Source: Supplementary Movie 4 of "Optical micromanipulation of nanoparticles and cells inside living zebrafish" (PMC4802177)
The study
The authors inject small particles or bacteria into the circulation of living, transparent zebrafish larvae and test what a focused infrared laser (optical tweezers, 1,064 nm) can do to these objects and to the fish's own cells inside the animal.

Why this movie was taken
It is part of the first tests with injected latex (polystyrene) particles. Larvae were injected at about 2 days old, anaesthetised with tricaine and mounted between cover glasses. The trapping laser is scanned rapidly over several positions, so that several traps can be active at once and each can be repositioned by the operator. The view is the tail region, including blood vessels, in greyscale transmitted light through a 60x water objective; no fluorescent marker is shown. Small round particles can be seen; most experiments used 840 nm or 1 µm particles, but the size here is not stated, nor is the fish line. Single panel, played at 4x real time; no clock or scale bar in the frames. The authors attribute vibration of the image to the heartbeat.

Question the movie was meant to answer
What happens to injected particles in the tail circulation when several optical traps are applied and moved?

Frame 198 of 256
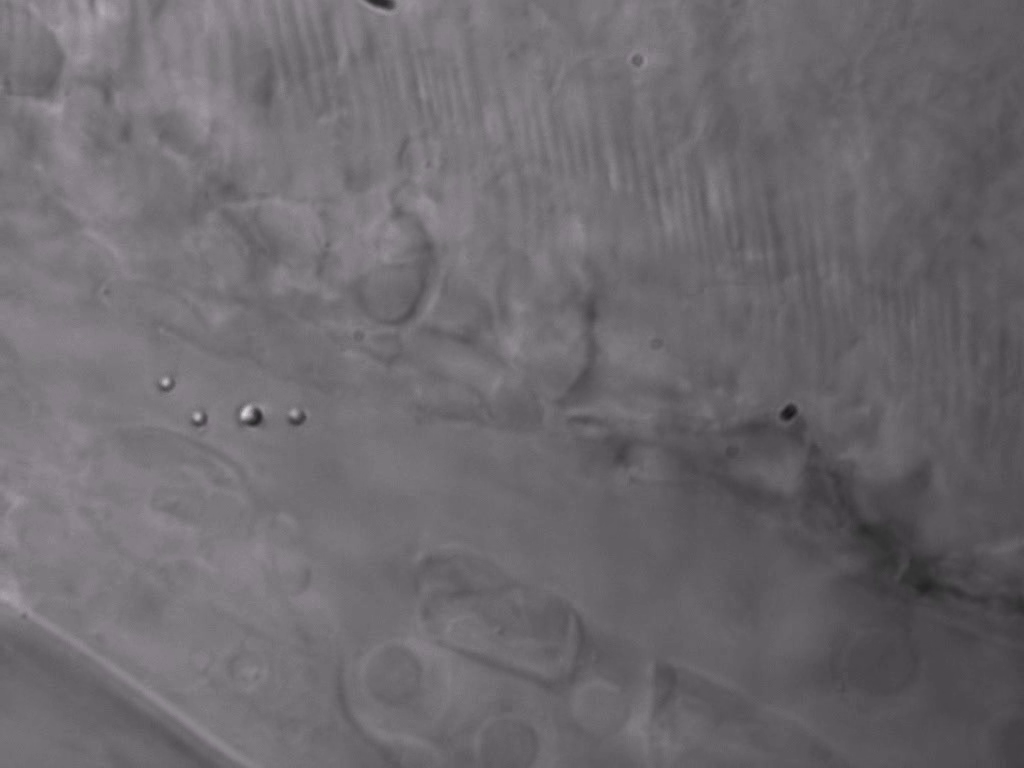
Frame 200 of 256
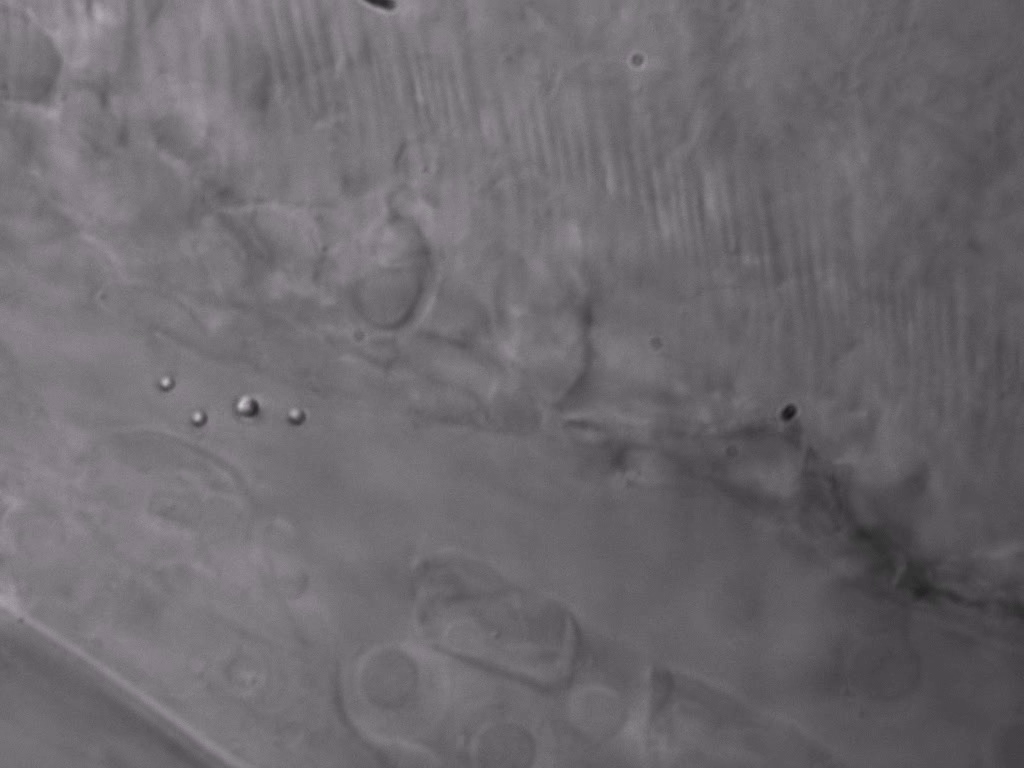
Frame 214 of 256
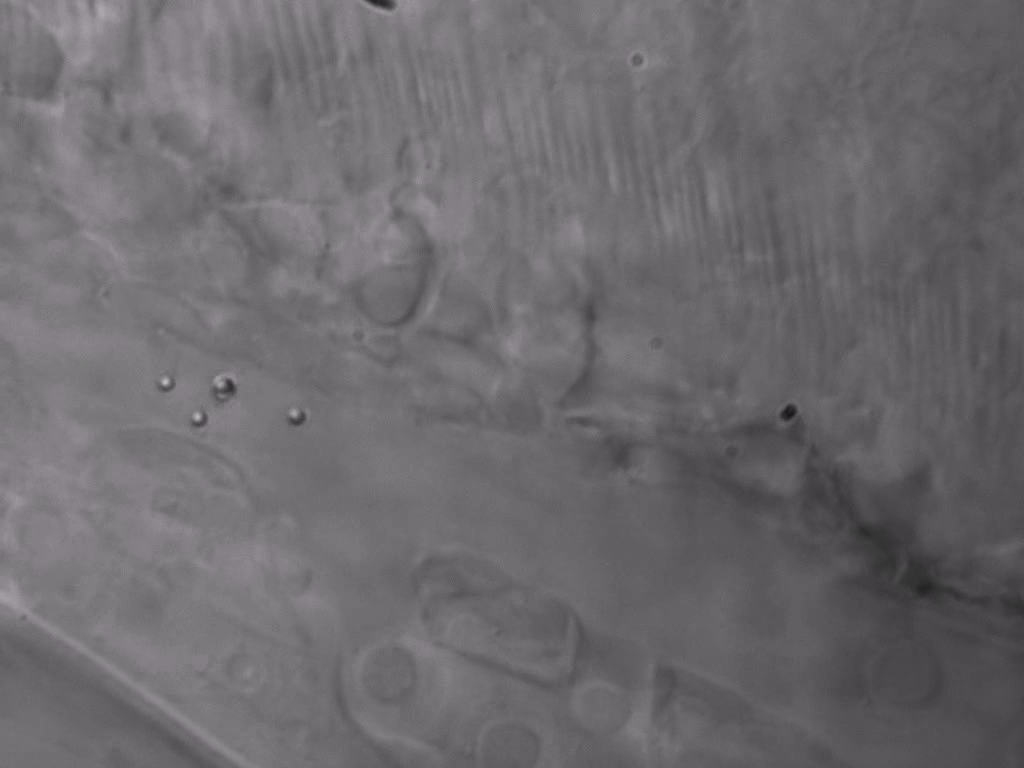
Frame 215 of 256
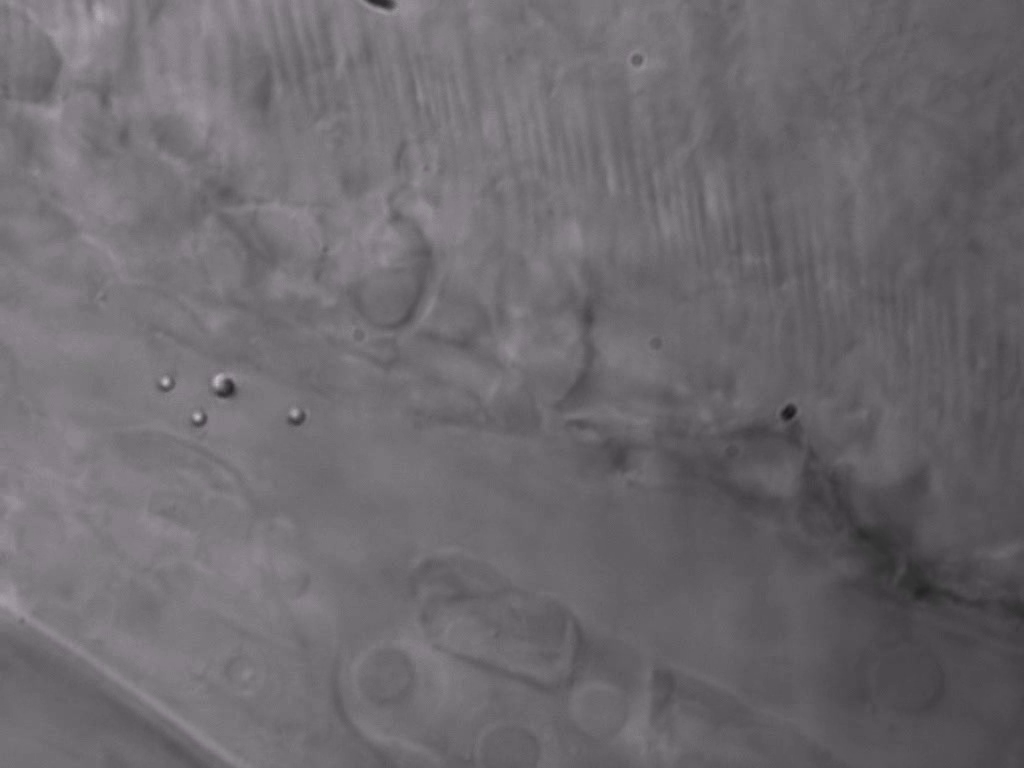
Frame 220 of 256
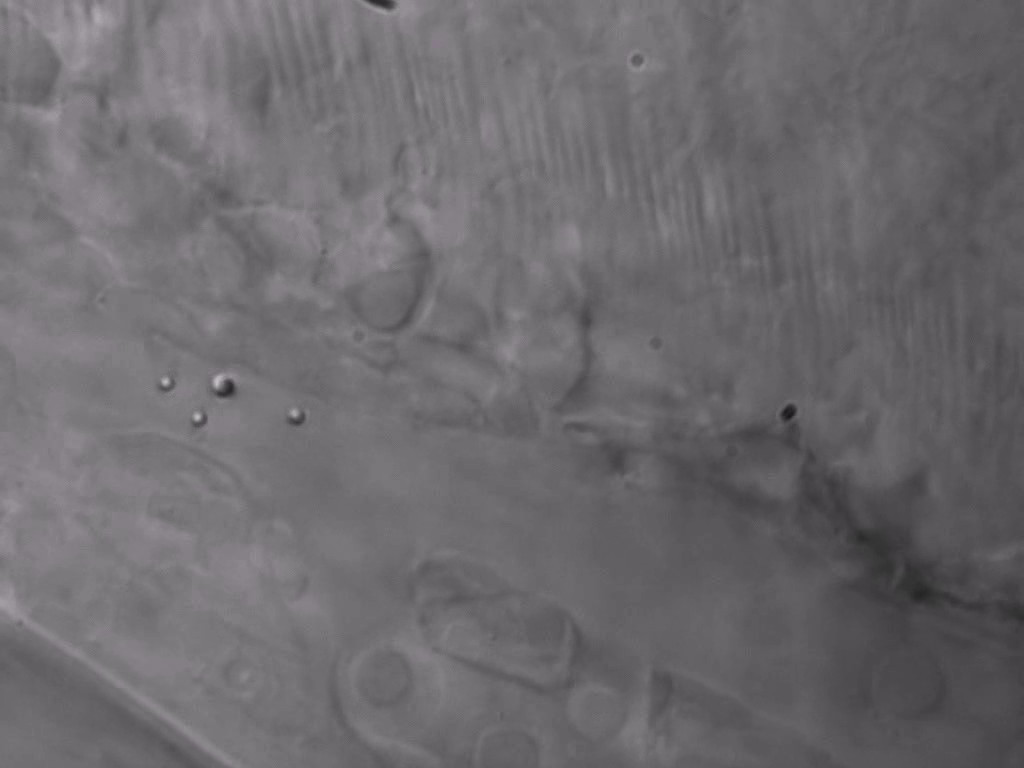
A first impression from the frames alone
Blood flow decays to a creep in two connected vessels while the tissue wobble continues. Seen: blood cells are replaced between images until about frame 149. After that the same cells stay in the channel. In the strip, one faint large outline advances by shorter and shorter steps after about frame 152. The regular tissue swing persists in the kymograph to the end. Inference: if the wobble is the heartbeat, as the authors say, the heart still beats while this segment loses through-flow. That points to a local bypass, a blockage outside the view, mounting pressure, deepening anaesthesia or laser heating. The gradual decay in both vessels fits a shared change in driving pressure better than a plug in either one. The beads look too small beside the lumen to block it directly.

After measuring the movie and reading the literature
Tail blood flow slows repeatedly, finally nearly stops
In one drugged zebrafish larva, blood cells near the tail tip go through three slow phases, two of which end in recovery, and the last fades to a near-standstill while the tissue keeps wobbling at the same pace.

No heart record, upstream view or laser-off recording exists, so the cause of what follows is untested.

Blood cells near the tail tip of this larva do slow almost to a stop, as the first reader saw, but this is the last of three slow phases, not a single decay. The movie holds 85 distinct images, about 0.33 s apart by the paper's time stamps. After registration to fixed tissue, 3 of 3 tracked cells slow in the last phase: two in the broad strip, from 40 or 19 to 1-4 px per image, and one in the curved channel, from about 4 to 0-2. That is roughly 12 um/s down to under 1 um/s. They do not share one decay constant: 12 and 21 images in two, a poor fit in the third.

Earlier, 3 of 3 cells are slow but speeding up in frames 35-44, and 2 of 2 strip cells slow unevenly to 11-13 px per image by frame 98, before full flow returns within one image. No wobble phase break marks that point, though a cut of whole wobble periods would escape the test. One channel cell was nearly still in frames 68-77 while strip cells ran at 23-37 px per image, and another may have sped up at frames 95-98 when the strip was slow. These count against a single shared driving pressure.

The tissue swing persists at 0.19-0.21 cycles per image with little change in size. At three images per second it may be an alias of the heartbeat; my attempt to check this in Movie 5 failed. It shows continuing periodic motion, not preserved cardiac output.

The most ordinary reading is weak, unsteady perfusion of the distal tail loop under tricaine. The authors chose the dose by how slow they wanted the flow, and the drug weakens 2-day ventricles before rate falls. An obstruction or diversion outside the view fits the abrupt recovery better. A trap effect is not excluded; held beads imply the traps were on while flow recovered, and 0 of 3 other trapping movies show a fall, on a coarse index only.

The paper says tricaine slows blood and beads were moved to a slower region; Figure 1b neither plots nor mentions this slowing. The nearest paper opened, PMC7375249, reports anaesthetic-slowed flow and deliberate red-cell plugs. What remains is an untriggered slow-and-recover pattern in one fish: confirmed as seen, modest in interest.

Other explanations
1) Transient obstruction and release, or diversion, outside the view: 0.25. For: 1 abrupt recovery (frames 98-101); partial independence of channel and strip. Against: nothing seen lodging in view; the recovery at frames 35-44 is gradual; the last decline is smooth.
2) Trap or laser effect: 0.12. For: the final decay starts near the rearrangement of beads into a line (frames 145-152); no laser-off control. Against: beads were held, so traps were on, during fast flow and through the recovery at frame 101 (inference from held beads); beads are small beside the lumen; 0 of 3 other trapping movies show a fall on the coarse index.
3) Focus or plane change: 0.04. Against: in the last phase the same cells are followed for about 100 frames, NCC 0.79-0.99, and in-focus and out-of-focus cells both slow.
4) Cuts or altered playback rate: 0.04. Against: one new image every 3 frames throughout; no abrupt wobble phase break at frame 101 or 149 (fitted phase differences within 31 degrees over the movie, up to 24 near frames 95-101). A cut by a whole number of wobble periods would escape this test.

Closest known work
Nearest opened: PMC7375249 (passages): in adult zebrafish under optical tweezers, flow is below normal because of the anaesthetic and depends on tricaine concentration and time; trapped red cells close a branch on purpose. What is left as new here is only the untriggered pattern of slow phases and recovery within one larval recording.
PMC4802177 (source, opened): tricaine slows flow; this pattern is not described.
PMC2291041 (opened, passages): MS-222 weakens ventricular motion in 2-day embryos before rate falls; no tail flow measured in the passages read.
PMC5747476 (opened, passages): red-cell occlusion feedback in the zebrafish trunk; no stop-and-recover episodes in the passages read.
PMC10721208 (opened, passages): zebrafish flow model; no match in the passages read.
PMC2664803 (not opened, abstract opening only): heartbeat regularity read from caudal blood flow.

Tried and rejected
Raw frame differences as a flow measure: dominated by wobble. First registration gave integer-locked shifts, replaced by windowed cross-correlation after one script error; a first loading script ran out of memory. A Movie 5 wobble spectrum, meant to test aliasing, gave no clear peak. A common exponential decay was rejected. Correction: seven literature searches were run, not nine; they found no direct description of this pattern, which is weak evidence. Also corrected: only one recovery (frame 101) is abrupt; the recovery during frames 35-44 is gradual.

